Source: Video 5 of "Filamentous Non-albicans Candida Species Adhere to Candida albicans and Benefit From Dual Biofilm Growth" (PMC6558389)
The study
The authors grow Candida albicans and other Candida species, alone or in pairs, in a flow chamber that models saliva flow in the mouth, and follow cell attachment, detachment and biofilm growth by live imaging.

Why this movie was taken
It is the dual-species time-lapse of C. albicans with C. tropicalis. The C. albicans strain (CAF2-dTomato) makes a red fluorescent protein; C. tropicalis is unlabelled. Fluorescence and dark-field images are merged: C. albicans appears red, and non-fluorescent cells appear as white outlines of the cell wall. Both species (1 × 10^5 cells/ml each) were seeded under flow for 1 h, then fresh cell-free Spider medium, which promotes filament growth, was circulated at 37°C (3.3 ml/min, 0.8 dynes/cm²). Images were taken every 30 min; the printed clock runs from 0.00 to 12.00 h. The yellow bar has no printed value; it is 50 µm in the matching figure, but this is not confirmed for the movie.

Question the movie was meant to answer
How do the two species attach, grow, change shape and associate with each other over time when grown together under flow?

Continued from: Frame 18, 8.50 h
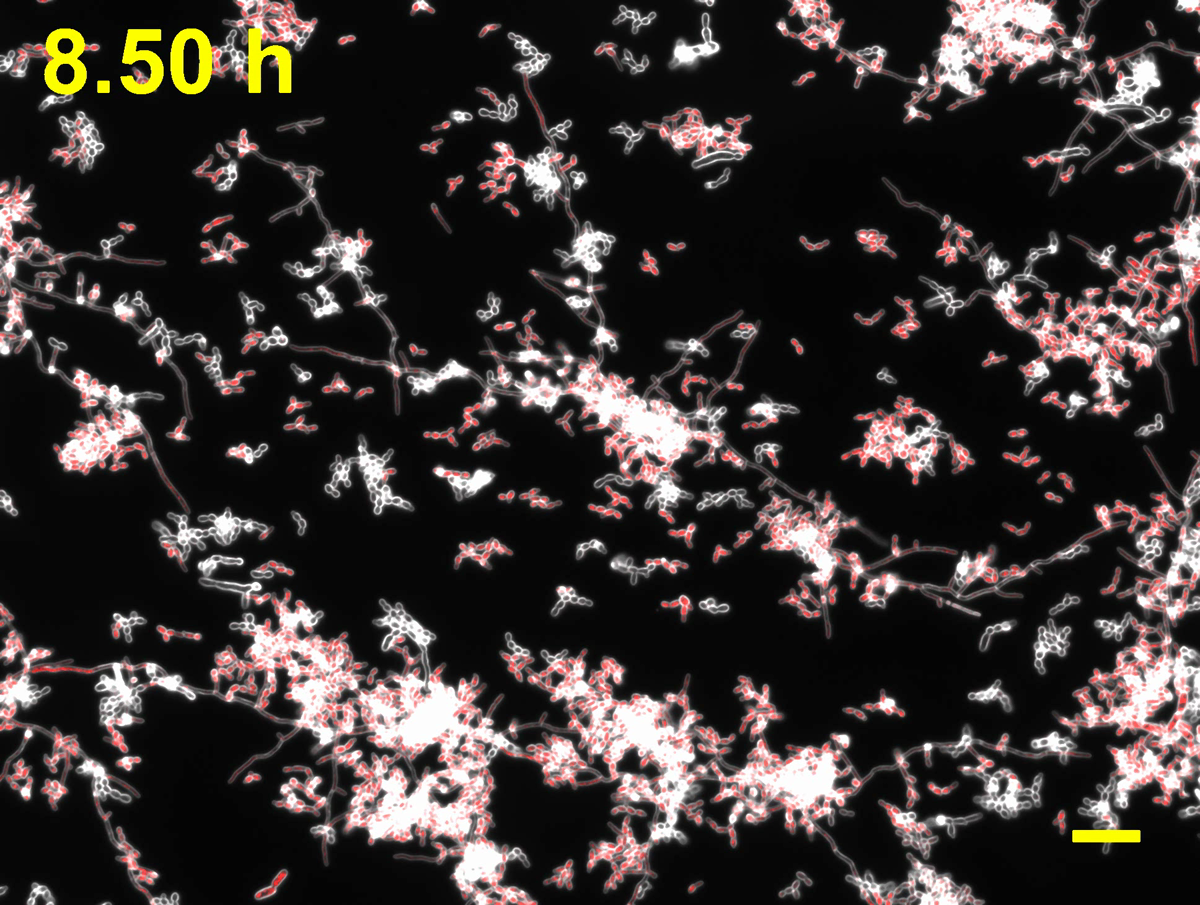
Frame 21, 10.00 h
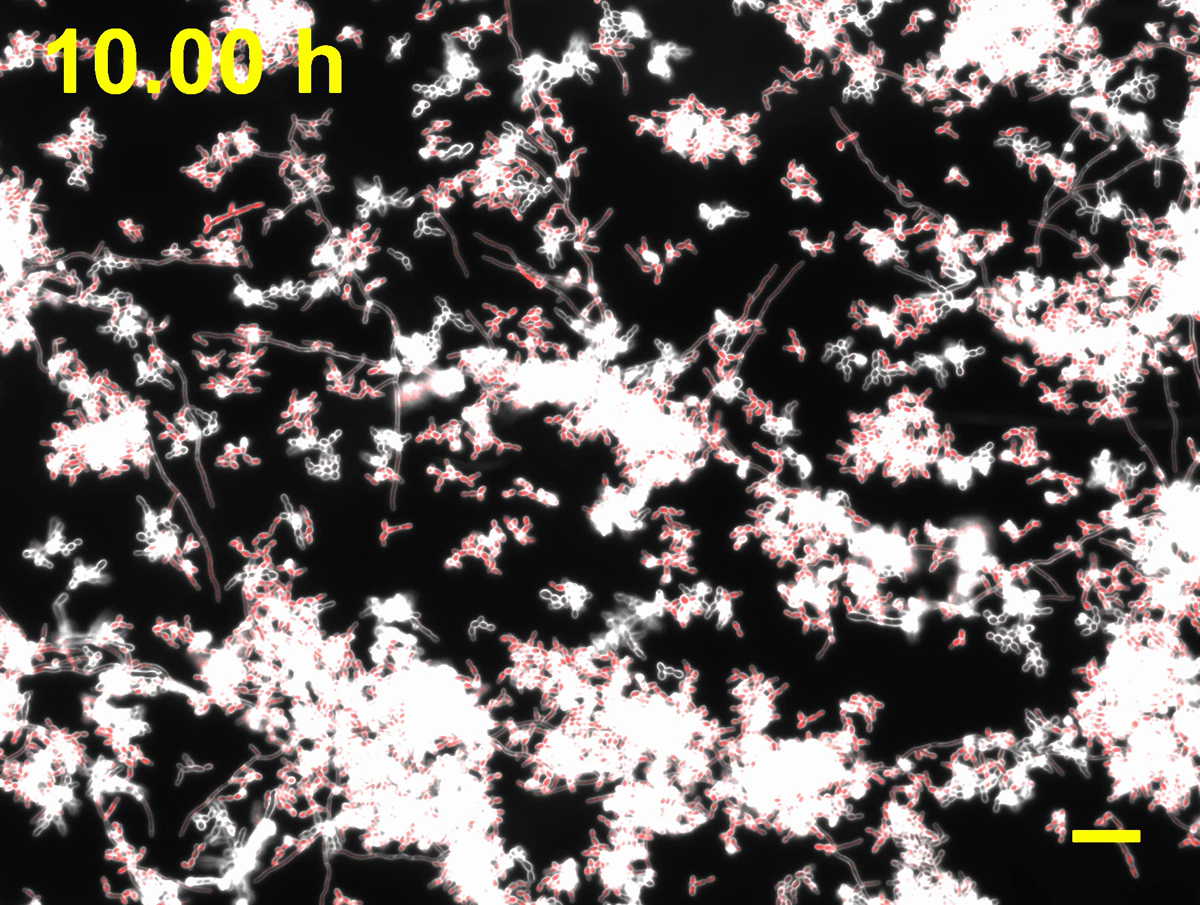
The mixed biofilm is moving from a surface network towards a stacked, three-dimensional one. *C. albicans* fills the belts around its hyphae with short cells, and even compact colonies away from them, such as the one on the right, enlarge in place and develop piled-up centres, so local budding is driving much of the growth. Saturated white probably reflects crowding and cannot be read as *C. tropicalis*.

Hyphae continue to explore: several tips advance about one bar length or more, including the left-hand hypha, which passes its unlabelled aggregate and is largely bare at its tip by 9.5 h.

On the right-hand hyphae, bright material appears by 9.0 h along a *C. albicans* hypha that had risen out of focus at 8.5 h, then builds into blurred masses that presumably stand above the surface. dTomato shows at their rims, so *C. albicans* contributes; budding along the raised hypha and captured cells are both possible, and any *C. tropicalis* inside is unreadable. Meanwhile two unlabelled clumps on open surface below the central network vanish by 9.0 h, while nearby small dTomato-positive groups stay and multiply. Across the field, more than half of the isolated unlabelled groups are displaced from 8.5 to 9.0 h, then most hold to 10.0 h, so *C. tropicalis* still leaves in bursts.

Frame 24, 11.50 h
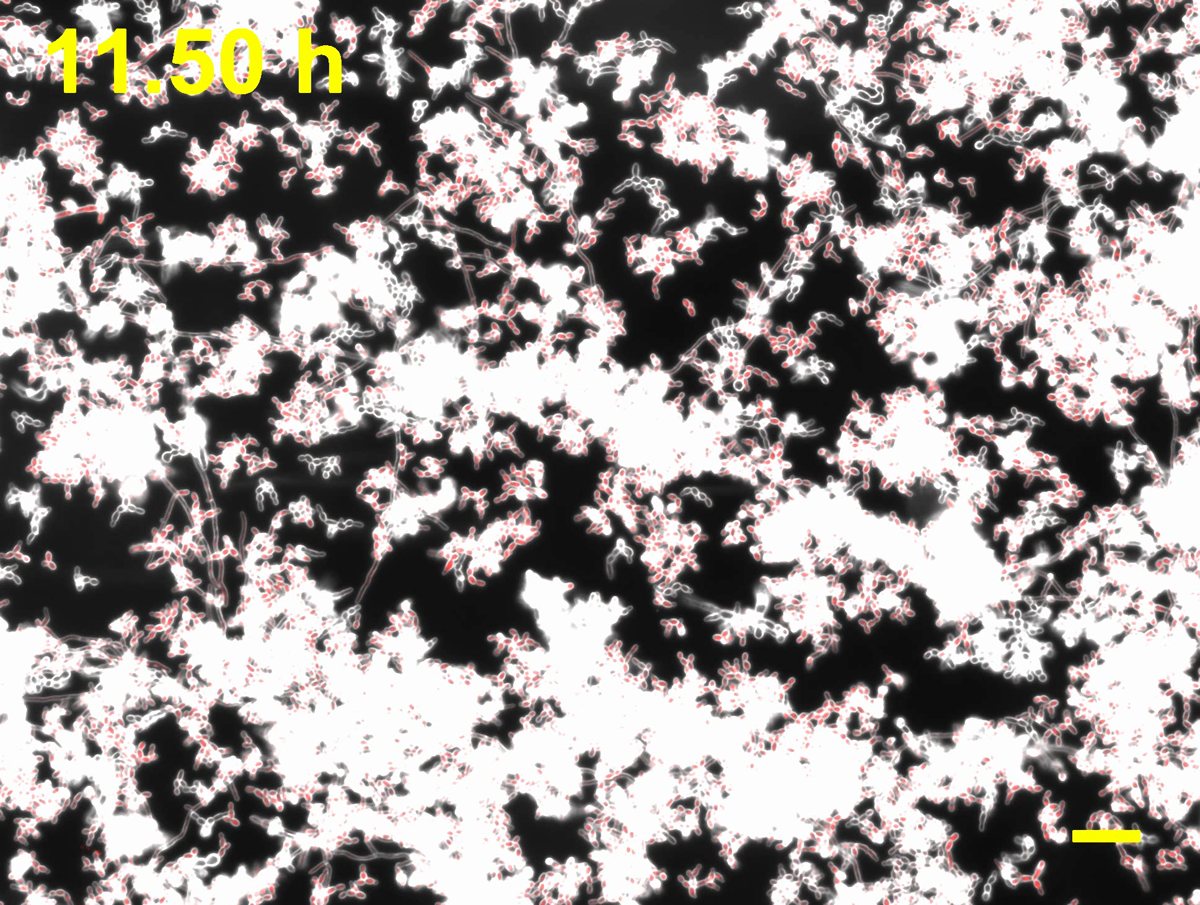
The mixed biofilm is closing into a nearly continuous mat, through two processes: *C. albicans* budding in place and large clumps appearing too fast for division, probably landed from the flow. Saturation drops at 10.5 h while the belts keep their positions, then returns strongly by 11.5 h. The open lanes do not darken and the covered area keeps rising, which argues against a shorter exposure; loss of loose upper cells fits better, since isolated unlabelled groups are also exchanged between 10.0 and 10.5 h while most small dTomato-positive ones stay. A focus change could add to the dip.

Hyphae still explore. The central downward hypha advances steadily and gains dTomato-positive cells along its sides, while the left-hand hypha joins the lower belt by 10.5 h.

From 10.5 h on, presumed *C. tropicalis* mostly holds, both beside the scaffold and on open surface. An unlabelled cluster on the right persists and enlarges throughout, as if dividing where it lodged. Beside the upper-left filament, however, a bulky mass appears between 11.0 and 11.5 h, too fast for division; its species mix is unreadable. Several open lanes remain between the belts, probably still carrying flow.

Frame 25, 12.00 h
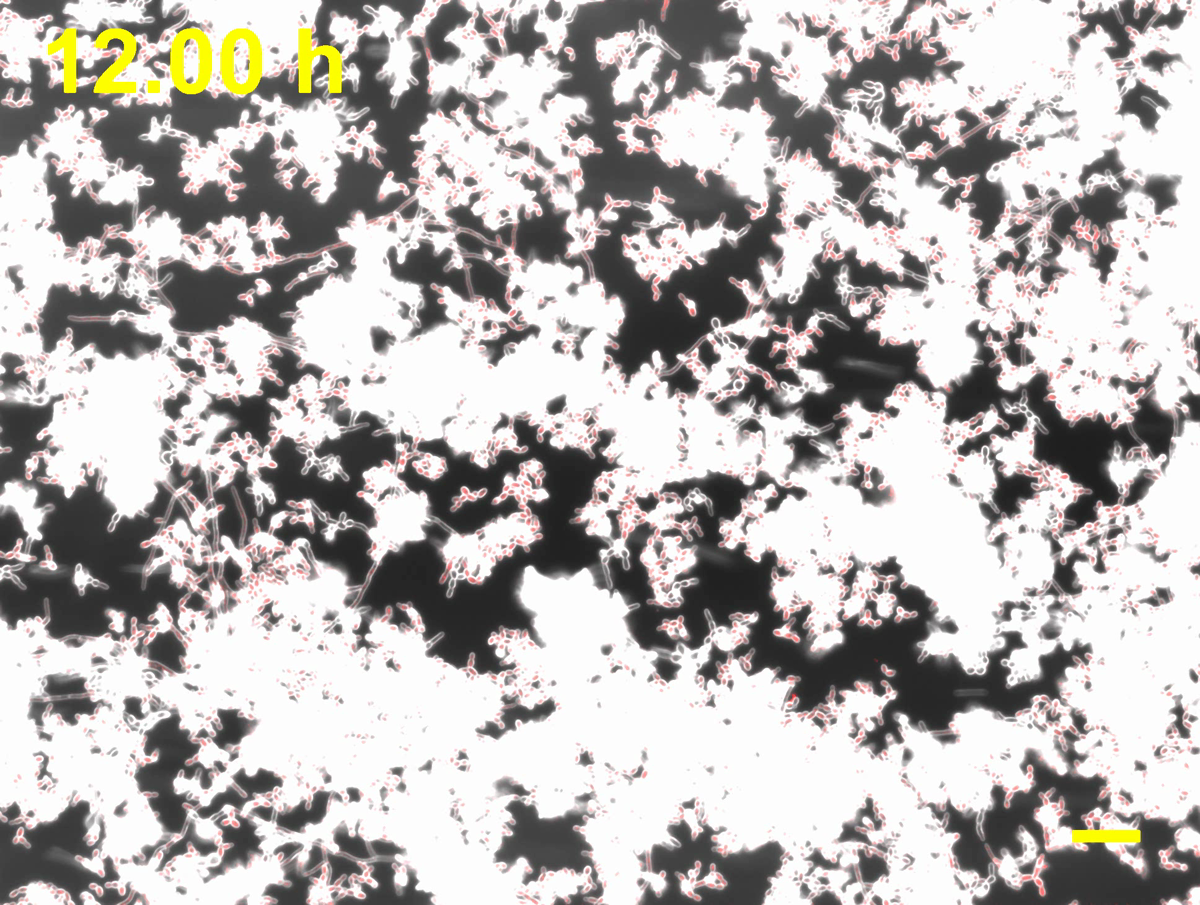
The mixed biofilm ends by consolidating: neighbouring colonies fuse while open lanes still carry flow. On the right, the compact *C. albicans* colony merges with the belt beneath it, nearly closing the gap between them. Budding probably contributes, but so much filling in half an hour suggests that clumps also landed or upper layers settled. The lanes brighten too, so scatter or exposure inflates the white area and biomass gain cannot be read from it. Streaks along the flow, probably passing cells, show the lanes remain channels.

Retention continues at fine scale: small dTomato-positive groups and unlabelled chains between the right-hand colonies and the central belt hold position. The bulky mass beside the upper-left filament stays and spreads, burying more of that filament, while more bright material builds up around the filament's upper end. Just beyond it, a dTomato-positive hypha running across an open lane is seen to link colonies on either side, so *C. albicans* hyphae still bridge the remaining gaps.

Overall, *C. albicans* supplies the durable hyphal and budding framework. Presumed *C. tropicalis* joins by repeated capture, loss and local growth, often on that framework but also independently; its final share within the stacks is unreadable.

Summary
This mixed biofilm combines a persistent *C. albicans* scaffold with a more mobile population of unlabelled, presumed *C. tropicalis*. Capture from the seeding flow raised six founders to about 90 cells and groups by 1 h. *C. albicans* soon extended germ tubes, while *C. tropicalis* budded into chains that elongated into probable pseudohyphae by 2.5 h. About two thirds of unlabelled groups left their places between 1.5 and 2 h and others landed, probably from upstream, while most *C. albicans* germlings stayed, probably anchored by hyphal adhesins.

From 4 to 7 h, hyphae lengthened, branched and linked groups. *C. tropicalis* repeatedly landed on them, grew or detached, in bursts separated by quiet half hours. By 7 h, short *C. albicans* cells crowded older hyphae, consistent with lateral budding, and small dTomato-positive groups had appeared on open surface. Budding then filled the gaps between hyphae, and the network appeared stacked by 10 h. By 12 h, colony growth and probable clump landings had nearly closed the mat, leaving open lanes. Brightness cannot measure final biomass, because scatter and exposure may contribute.

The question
The movie answers this partly. Both species attach readily: unlabelled groups outnumber *C. albicans* early through faster capture but turn over more (0.50–2.50 h). *C. albicans* forms persistent hyphae, then many short cells (2.50–10.00 h); *C. tropicalis* mainly forms budding chains and probable pseudohyphae, with a few long, hypha-like filaments. They associate by capture from flow, hyphal encounter and local growth, and partnerships are often reversible (2.50–8.50 h). *C. tropicalis* also settles alone, so it does not require *C. albicans*.

The paper's single-species movies support this reading. *C. tropicalis* alone also exchanges most of its groups in sudden episodes between quiet periods, while *C. albicans* alone keeps about 95% of its groups in place per half hour over roughly 1.3–8.8 h. Turnover is therefore a property of *C. tropicalis*, not a result of mixing. Cells near hyphae sometimes seem better held after 6.5 h, but faint hyphae confuse that comparison, so whether *C. albicans* improves *C. tropicalis* retention remains unproven. The final species shares are unreadable in the saturated stacks (10.00–12.00 h).

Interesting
1. Early *C. albicans* made germ tubes within an hour, yet many small dTomato-positive groups seen at 7 h are still mostly short budding cells at 10 h. *C. albicans* alone also goes from long hyphae to dense short cells by about 9 h, so *C. tropicalis* is not needed. Farnesol, nutrient depletion or a yeast-biased state inherited from hyphae could suppress filamentation. The contrast is clear; the cause is a guess. Replacing the circulating medium or using a farnesol-deficient strain would test this.

2. Unlabelled groups left in synchronous bursts (for example 1.5–2, 4.5–5 and 6.5–7 h), and multicellular groups appeared elsewhere, whereas hyphal *C. albicans* mostly stayed. Brief flow disturbances may strip weakly held *C. tropicalis* and disperse it downstream as ready-made colonies. The bursts are clear, resettlement probable, the trigger unknown. Labelling *C. tropicalis*, recording flow and imaging the upstream surface every minute would trace it.

3. Hyphal tips often kept bright dTomato while older stretches dimmed, then bore short cells. Vacuolated compartments may regain cytoplasm and resume the cell cycle. I am moderately confident in the dimming, less in its cause; photobleaching or unequal reporter expression could contribute. Vacuole and nuclear markers, with bleaching controls, would distinguish these.

